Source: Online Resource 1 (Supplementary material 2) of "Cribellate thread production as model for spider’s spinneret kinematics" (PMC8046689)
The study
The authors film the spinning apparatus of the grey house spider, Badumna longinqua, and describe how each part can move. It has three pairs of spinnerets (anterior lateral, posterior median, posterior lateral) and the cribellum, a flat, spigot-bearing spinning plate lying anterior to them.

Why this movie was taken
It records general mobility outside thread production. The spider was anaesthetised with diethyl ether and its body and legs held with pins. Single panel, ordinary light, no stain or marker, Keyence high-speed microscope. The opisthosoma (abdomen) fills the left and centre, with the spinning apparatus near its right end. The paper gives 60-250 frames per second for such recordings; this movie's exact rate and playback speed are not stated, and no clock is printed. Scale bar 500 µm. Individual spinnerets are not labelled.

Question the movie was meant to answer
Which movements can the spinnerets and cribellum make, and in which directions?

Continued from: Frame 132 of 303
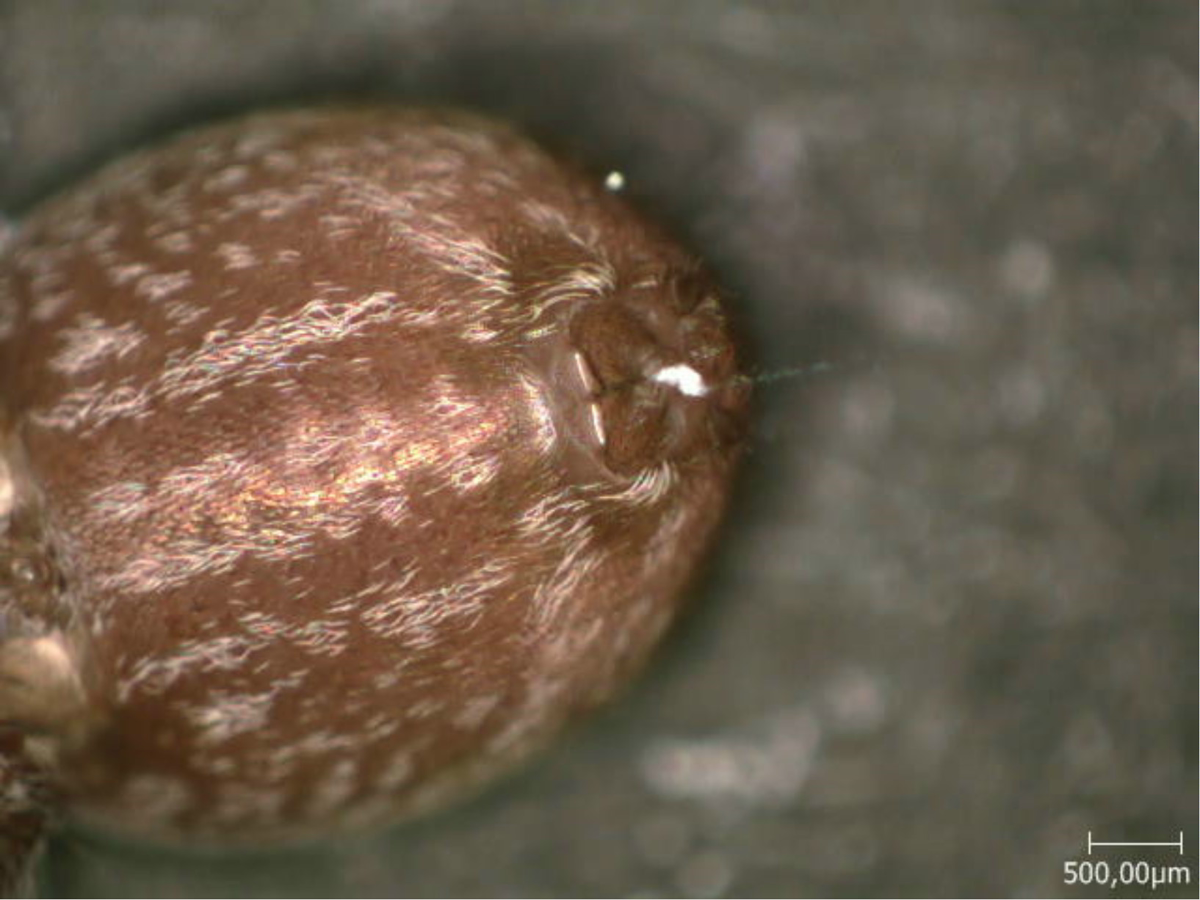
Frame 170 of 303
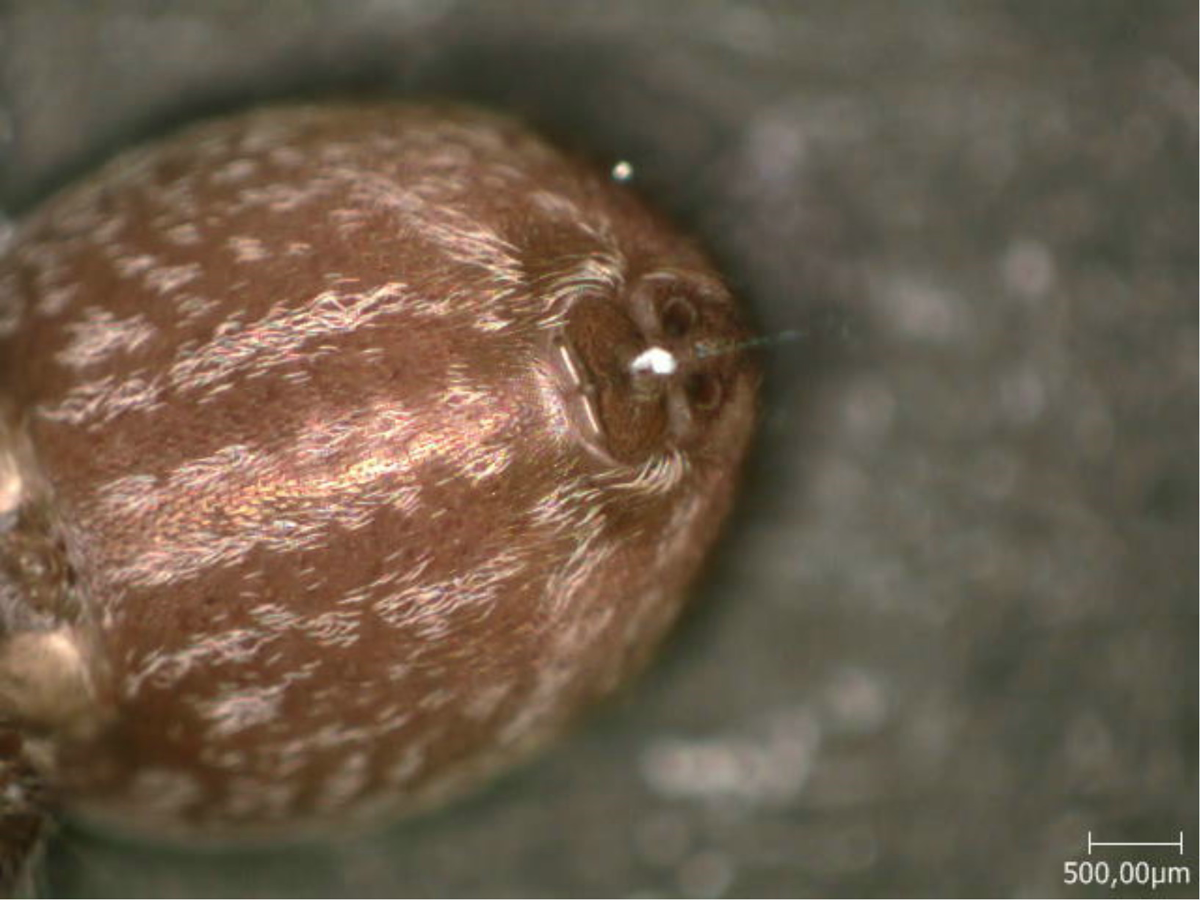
The whole spinning apparatus moves forward and toward the ventral side in two stages, with both sides acting together this time. Early on, the bases of the probable anterior lateral pair creep forward by about 0.03 to 0.06 mm relative to the abdominal wall, and the posture then barely changes. Late in the interval the bases advance again, by up to about 0.08 mm and more on one side, narrowing the pale cuticle in front. Behind them two dark, bristly ends come into view, one on each side, and turn into clear rings. These are probably the posterior lateral spinnerets seen nearly end-on as they turn ventrally, though their pair remains uncertain. Near-simultaneous muscle contraction on both sides probably drives the swing, perhaps with haemolymph pressure helping raise the rear pair.

The probable cribellum's bars dull into broad faces during the first advance and flash back during the second, when the plate also jumps forward by about 0.1 mm. The front pair stays nearly closed throughout. Opposite changes during movement in the same direction mean that tilt does not follow the bases in a one-way manner: the plate may pass through two angles that reflect brightly, or be tilted partly by muscles of its own. The probable silk line persists, without clear new spinning.

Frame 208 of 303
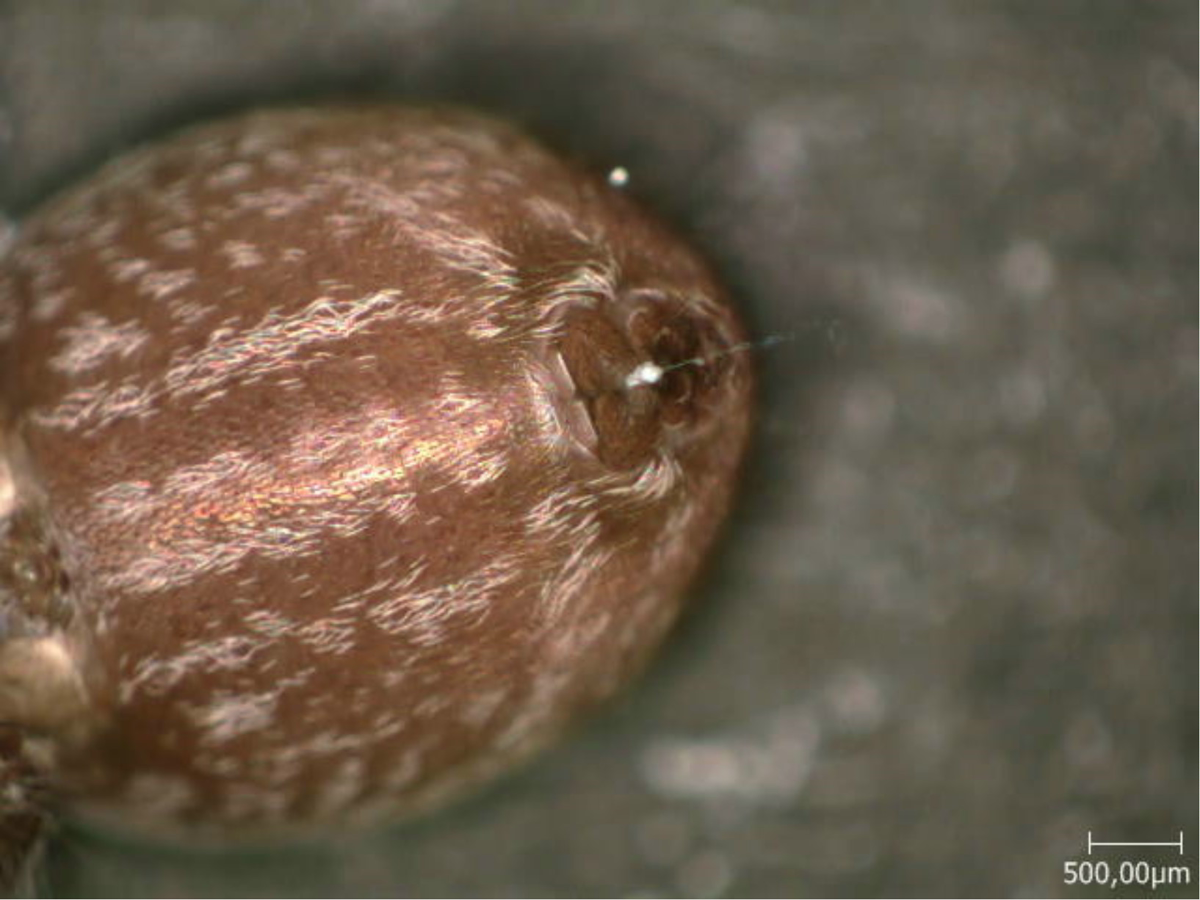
The posterior spinnerets fold in toward the midline behind an almost still front pair, so the rear group can be gathered without the front pair swinging with it. The two ring-like ends lose their separation early, and several dark, rounded lobes pack behind the probable anterior lateral spinnerets; late in the interval, one side's lobe rolls further into view. The extra lobes may be the posterior median spinnerets, or the basal parts of the two-part posterior laterals, so individual pairs remain uncertain. Muscles acting on both sides probably draw them together.

The front bases stay within about 0.01 mm of their place relative to the abdominal wall, yet the probable cribellum changes on one side. One bar broadens and dulls in the first half while the other stays narrow and bright to the end, only slightly weaker. The halves may therefore tilt somewhat separately, without any driving movement of the bases. The abdomen is nearly at rest while most of this happens, which makes changed lighting a weaker explanation, though slight rolling cannot be excluded.

The probable silk line is clearer across the gathered lobes and can be followed in to the bright spot, so it probably comes from the front pair; in another cribellate spider the anterior spinnerets carry the major ampullate spigots (PMC6872738). New spinning is not evident.

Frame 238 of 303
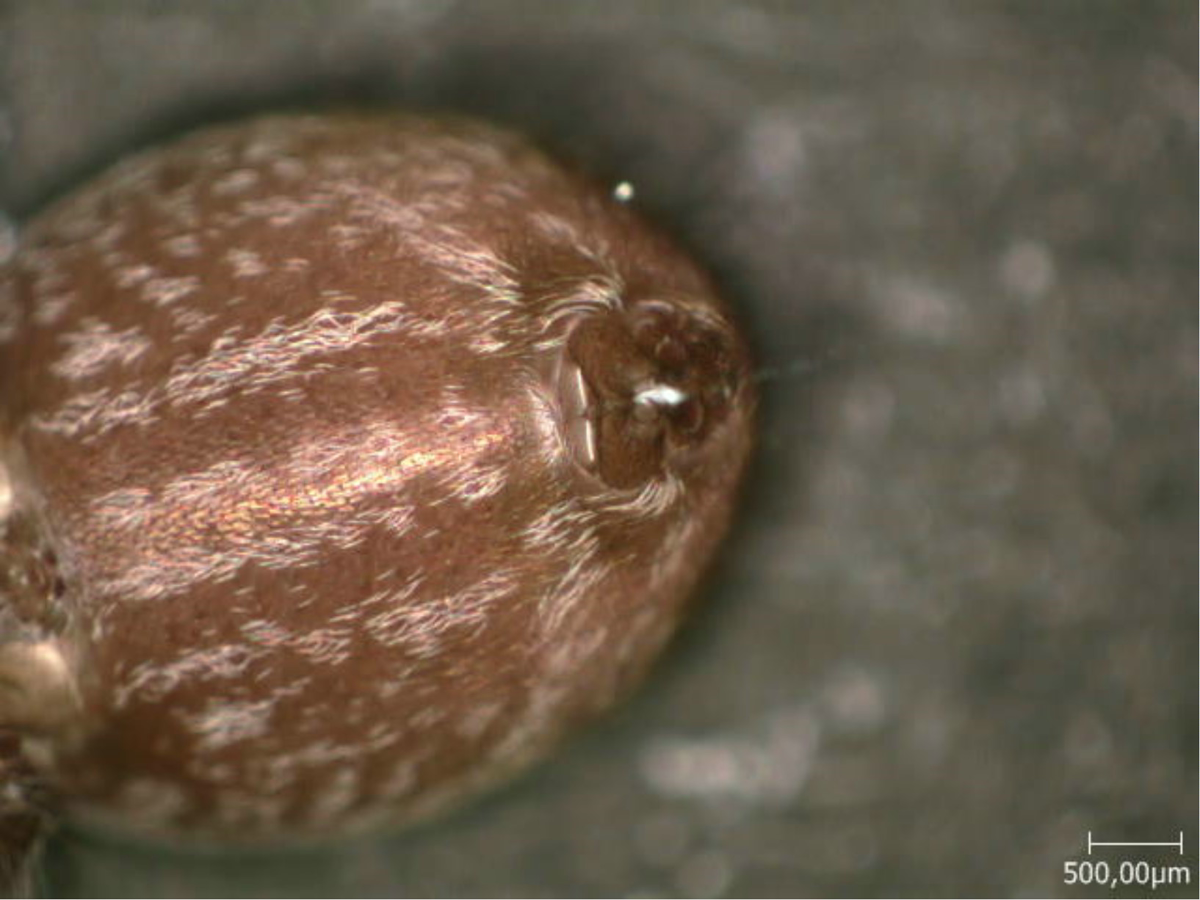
The spinning apparatus holds its gathered posture for about half of this interval, slackens slowly, then the front pair turns abruptly near the end. During the slackening the bases of the probable anterior lateral spinnerets slip rearward by about 0.05 mm relative to the abdominal wall. In the last few frames the two lobes swing from an oblique to a more symmetrical stance, with broader rounded ends meeting at a midline seam, while the posterior cluster stays packed behind them. Muscles on the two sides probably pull unequally to square up the pair; the abdomen pivots by only about 1 degree, too little to account for the turn.

The probable cribellum changes with both movements. One half is already a dull face at the start; the other stays narrow and bright until the bases begin to slip back, then broadens and dulls within a few frames. Both become narrow and bright again when the front pair turns. The slow dulling therefore has a matching base movement and does not need muscles of the plate itself, although the earlier difference between the halves is left unexplained.

The probable silk line looks shorter and fainter after the turn, probably from changed angle or lighting, with no evidence of new spinning.

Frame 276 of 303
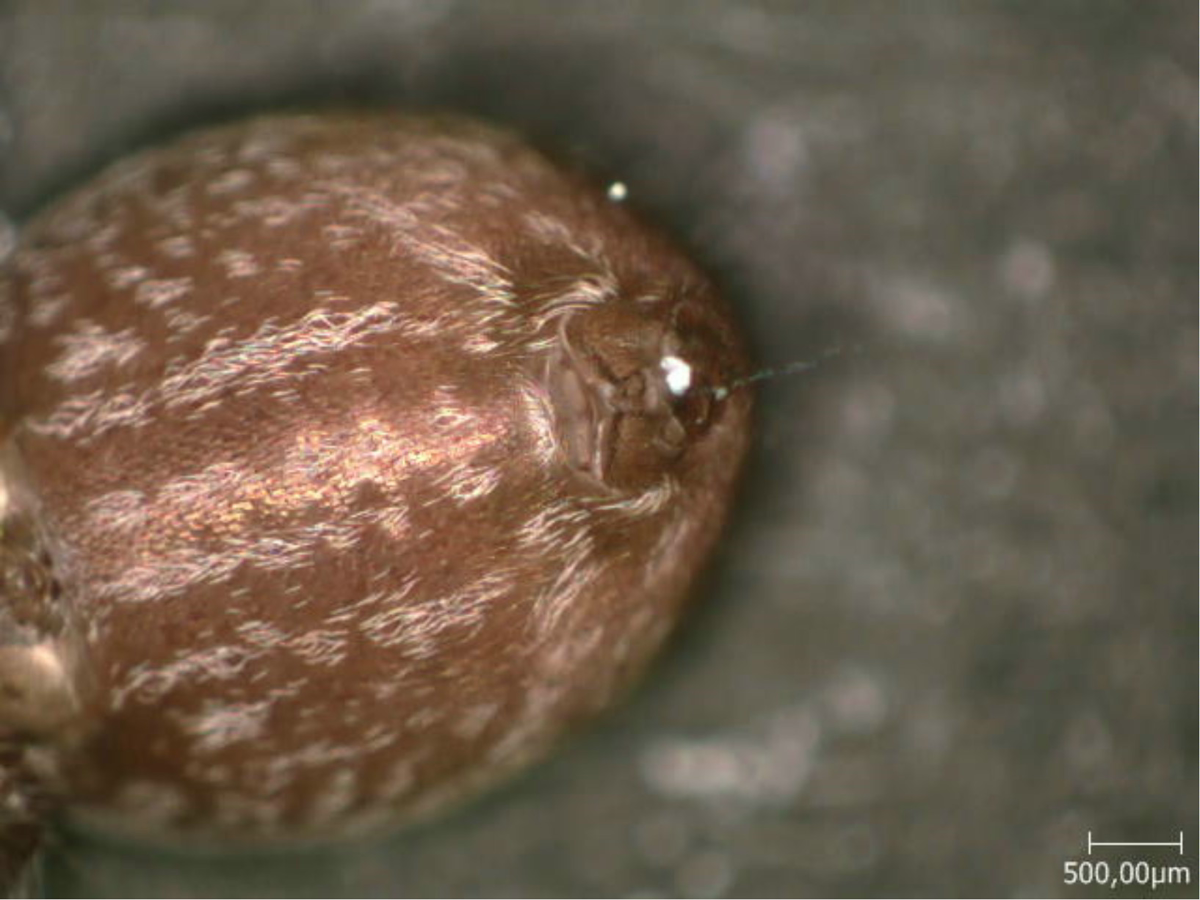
The spinning apparatus relaxes and re-tightens once, then opens rearward more fully, so the gathered posture was not its endpoint. The probable anterior lateral spinnerets first slip apart slightly and draw back together. As they part, a pale strand briefly links the bright spot to the tip of the opposite spinneret, again suggesting silk stretched between the front tips. The posterior cluster then loosens into two separate ring-like ends, probably the posterior laterals. Only after that, in the last part of the interval, do the front lobes separate into a wide, branched cleft of pale tissue, their bases sliding rearward by roughly 0.1 to 0.15 mm relative to the abdominal wall. As their tips swing back, much of the rear group disappears behind them. Muscles on both sides probably change tension together, with soft cuticle around the bases unfolding.

The probable cribellum repeats the cycle with them: narrow, bright bars become broad, dull faces as the bases slacken, brighten when they tighten, though one half only intermittently, then broaden again as they slide back. This fits passive coupling. The faces are probably the plate turned broadside and the bars a steeper glancing view, though lighting contributes.

The probable silk line is clearer at the end, but it does not show new spinning.

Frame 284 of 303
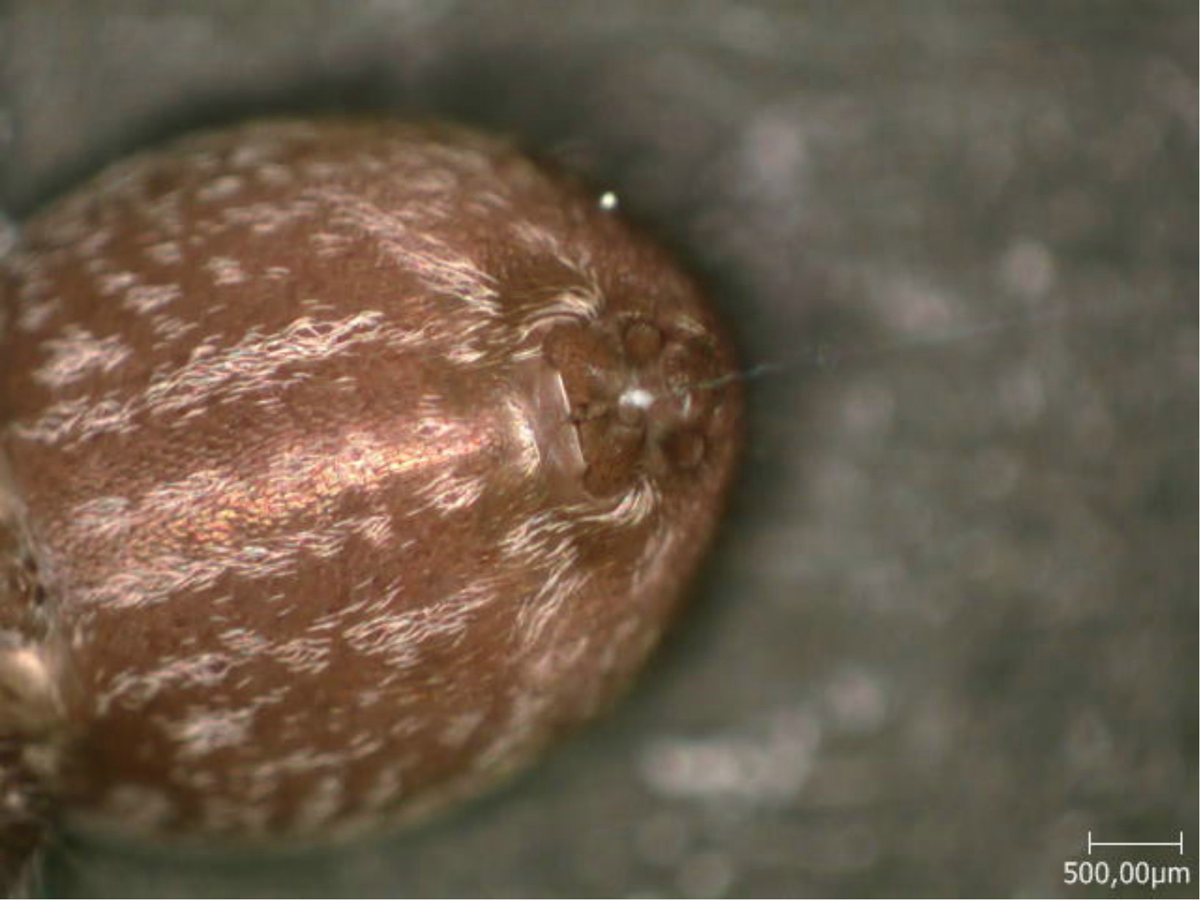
The spinning apparatus reverses its rearward opening with a quick swing forward and toward the ventral side. The bases of the probable anterior lateral spinnerets move forward by somewhat under 0.1 mm relative to the abdominal wall, and their tips turn forward, although a pale gap remains between them. Two dark, ring-like ends then emerge behind, one on each side, much as they did in the earlier two-sided swing. These are again probably posterior lateral spinnerets seen nearly end-on, so this coordinated posture can be repeated. Muscles on both sides probably contract together, perhaps with haemolymph pressure supporting the rear pair.

The broad faces of the probable cribellum narrow into bright bars early in the swing, before both rear ends are clear. Tilt thus accompanies the advance of the bases even without full midline closure, again favouring passive coupling, though the abdomen also shifts and changes the lighting. The probable silk line can be followed farther, but better illumination or changed tension could explain this without new spinning.

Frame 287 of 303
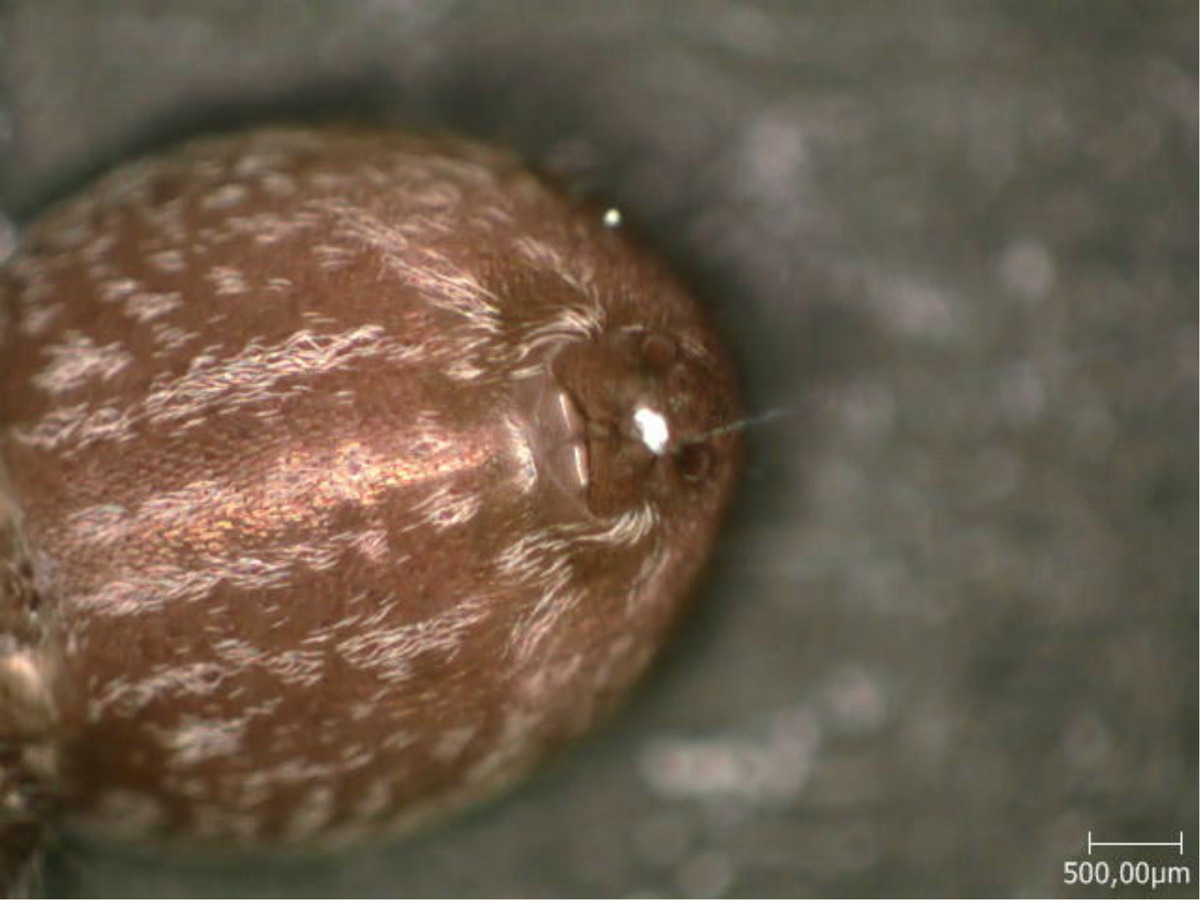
The spinning apparatus ends its forward swing by closing the front pair and easing back. The probable anterior lateral spinnerets draw together, replacing much of the pale gap between them with a short, narrow midline seam, while their bases slip rearward by about 0.05 mm relative to the abdominal wall. Behind them, the two probable posterior lateral ends also slip rearward and become less distinct, more clearly on one side. Front closing again goes with rear withdrawal, so muscles probably pull or release both groups in one sequence. The whole abdomen is meanwhile swinging sideways, by about 0.09 mm at its rear.

One half of the probable cribellum stays bright. The other is dull at first and brightens as the bases slip back, although the plate itself hardly moves along the abdomen. Tilt and base position are therefore related but not locked together, and the halves can differ.

The bright spot and the root of the probable silk line shift toward one side by more than the abdomen does, so the silk is probably carried by moving spinneret tips. The spot's abrupt enlargement fits a turning silk-coated or reflective surface, but a little fluid cannot be excluded. The shorter visible line does not show new spinning.

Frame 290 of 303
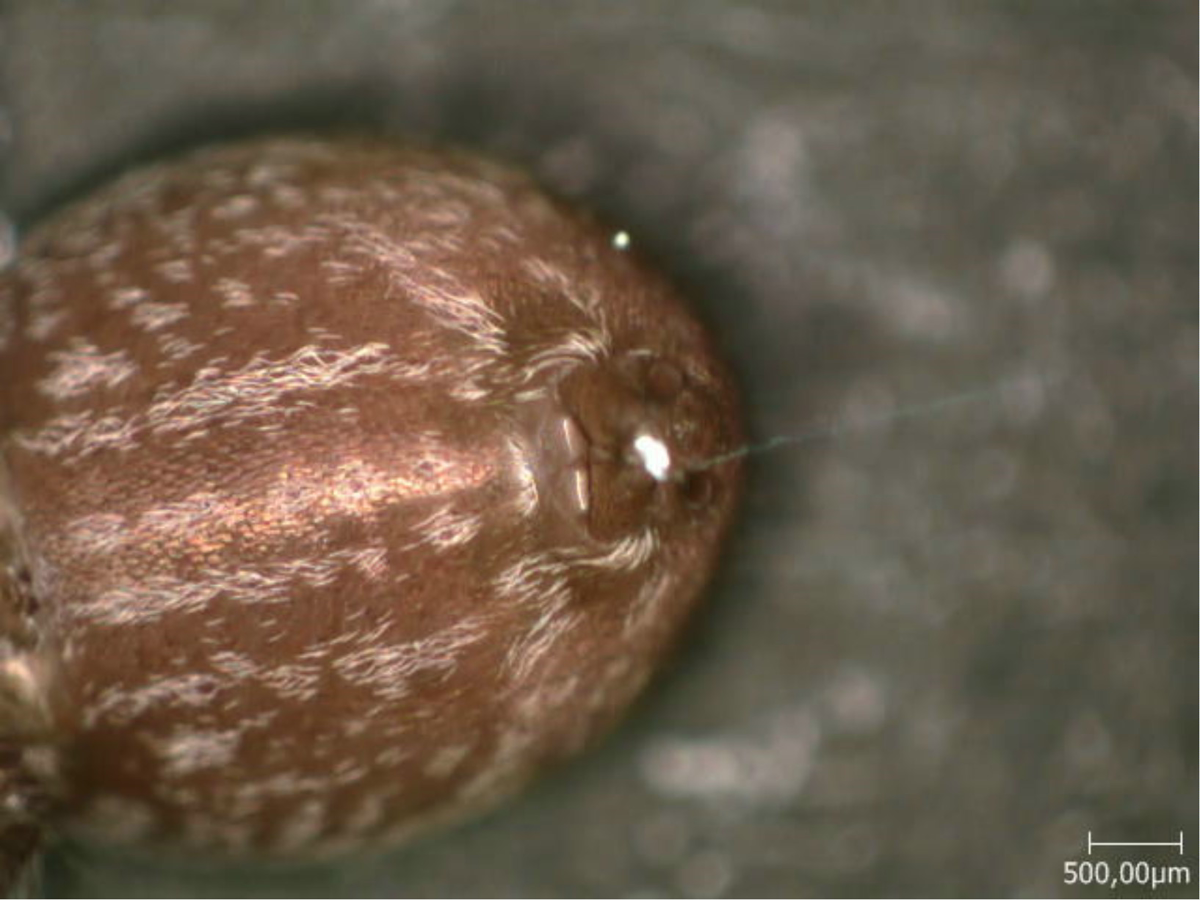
The spinning apparatus now holds its posture while the whole abdomen swings sideways around its narrow front attachment, the pedicel. The rear end travels about 0.13 mm at a steady pace and the front much less, as expected of a body pivoting there. Muscles at the pedicel could drive this, although recoil against the pins is also possible. The seam between the probable anterior lateral spinnerets and the two probable posterior lateral ends are carried along with little change, so the closed stance is probably held by sustained muscle tone.

The two bars of the probable cribellum stay narrow and bright throughout the swing. Abdominal movement of this size and direction therefore does not by itself change their reflection, which supports reading the earlier flashes as real tilting, though rolling could act differently.

The probable silk line becomes visible more than 1 mm farther out, while its root moves only about 0.15 mm. Most of that length was probably already there and caught the light or tightened, rather than being newly drawn.

